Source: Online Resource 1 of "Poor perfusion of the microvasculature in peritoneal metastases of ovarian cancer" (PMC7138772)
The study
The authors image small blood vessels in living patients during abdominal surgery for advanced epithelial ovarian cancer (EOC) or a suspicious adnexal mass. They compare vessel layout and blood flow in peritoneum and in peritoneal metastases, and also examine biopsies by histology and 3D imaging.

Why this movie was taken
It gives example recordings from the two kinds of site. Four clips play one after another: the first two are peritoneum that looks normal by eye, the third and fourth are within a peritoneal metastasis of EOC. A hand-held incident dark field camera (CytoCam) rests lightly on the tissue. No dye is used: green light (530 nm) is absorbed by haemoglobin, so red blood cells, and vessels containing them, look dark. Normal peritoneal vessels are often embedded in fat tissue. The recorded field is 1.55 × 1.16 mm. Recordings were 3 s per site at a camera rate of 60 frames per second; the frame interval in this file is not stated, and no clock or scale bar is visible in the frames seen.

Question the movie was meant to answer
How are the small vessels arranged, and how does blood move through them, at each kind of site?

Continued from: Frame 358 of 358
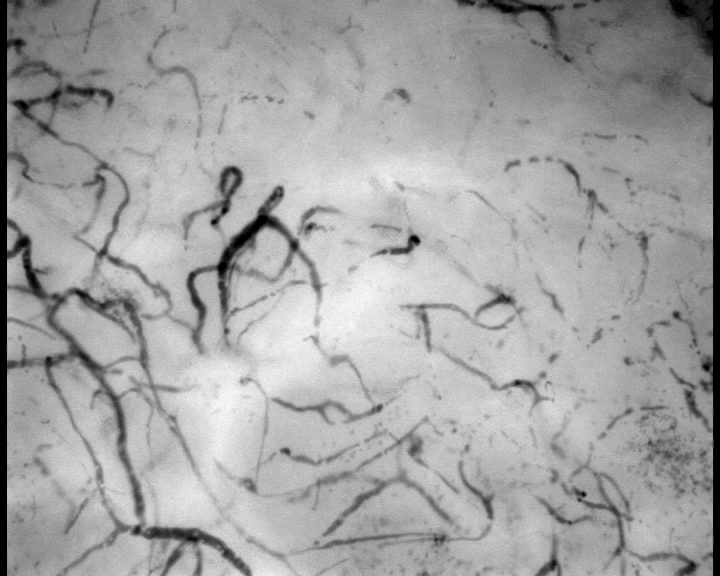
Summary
Red cells carry oxygen through two differently built microvascular beds. The frame interval is unknown and the red-cell pattern jumps about eleven frames into at least the first two clips, so times are frame numbers, speeds are per frame, and comparison between clips is approximate.

In normal-looking peritoneum (frames 1–71 and 72–170), larger vessels connect to capillaries along adipocyte borders. In the first clip, blood leaves the fork through one branch at about 30–45 µm per frame, so the fork is probably an arteriole dividing. In the second, capillaries feed a winding venule and other vessels that drain to a large trunk. Superficial vessels lost red cells by frame 117; the winding venule then refilled from its capillaries and flow sped up after about frame 147. Changing camera pressure is the likeliest cause.

In the metastasis (171–257 and 258–358), adipocyte outlines are absent, and vessels bend, coil, loop and end bluntly in pale tissue, probably tumour and stroma. In the third clip some vessels surge, stop or reverse while many stand still. In the fourth, even most fuller vessels hold nearly static blood; a few creep at 1–2 µm per frame.

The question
Layout: normal peritoneum has smooth or gently winding vessels of graded size serving fat (frames 1 and 117). The metastasis has irregular, tortuous vessels with abrupt calibre changes and apparent loops, sparse at one site (216) and crowded at the other (297, 358).

Flow: red cells visibly changed along about half of the traceable vessel length in the second peritoneal clip, a third in the third clip and a twentieth in the fourth. The largest, darkest or deepest vessels cannot be read, so these are rough figures. Other patients with peritoneal tumours also had more vessels without flow, 46% against 11% in control areas [PMC7925603]. Four sites cannot show how general this is, and pressure may have stopped some flow. Speeds per second need the true frame interval.

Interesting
1. Superficial peritoneal vessels emptied and refilled, and one limb reversed its flow at about frame 155 (frames 72, 117, 162 and 170). Low-pressure vessels may be collapsing under the camera, or supply may change. I am confident of the reversal, less so of its cause. Recording contact force with red-cell speed would test it.

2. Patches of fine dots beside metastatic vessels follow no vessel and do not stream (297, 358). They could be red cells leaked from fragile walls. Confidence is low, because surface blood would look similar. Rinsing and re-imaging, then staining that biopsy for red cells, endothelium and pericytes, would distinguish them.

3. In the metastasis, fullness does not mean flow: wide, dark vessels kept their gaps in place (258–358), while thin ones in the third clip shuttled red cells to and fro. Poor outflow or equalised pressures across loops could explain this. Confidence in the near-stasis is high, in its cause low; the camera's slide or weight may contribute. Longer recordings without contact, with an injected plasma tracer, would decide.

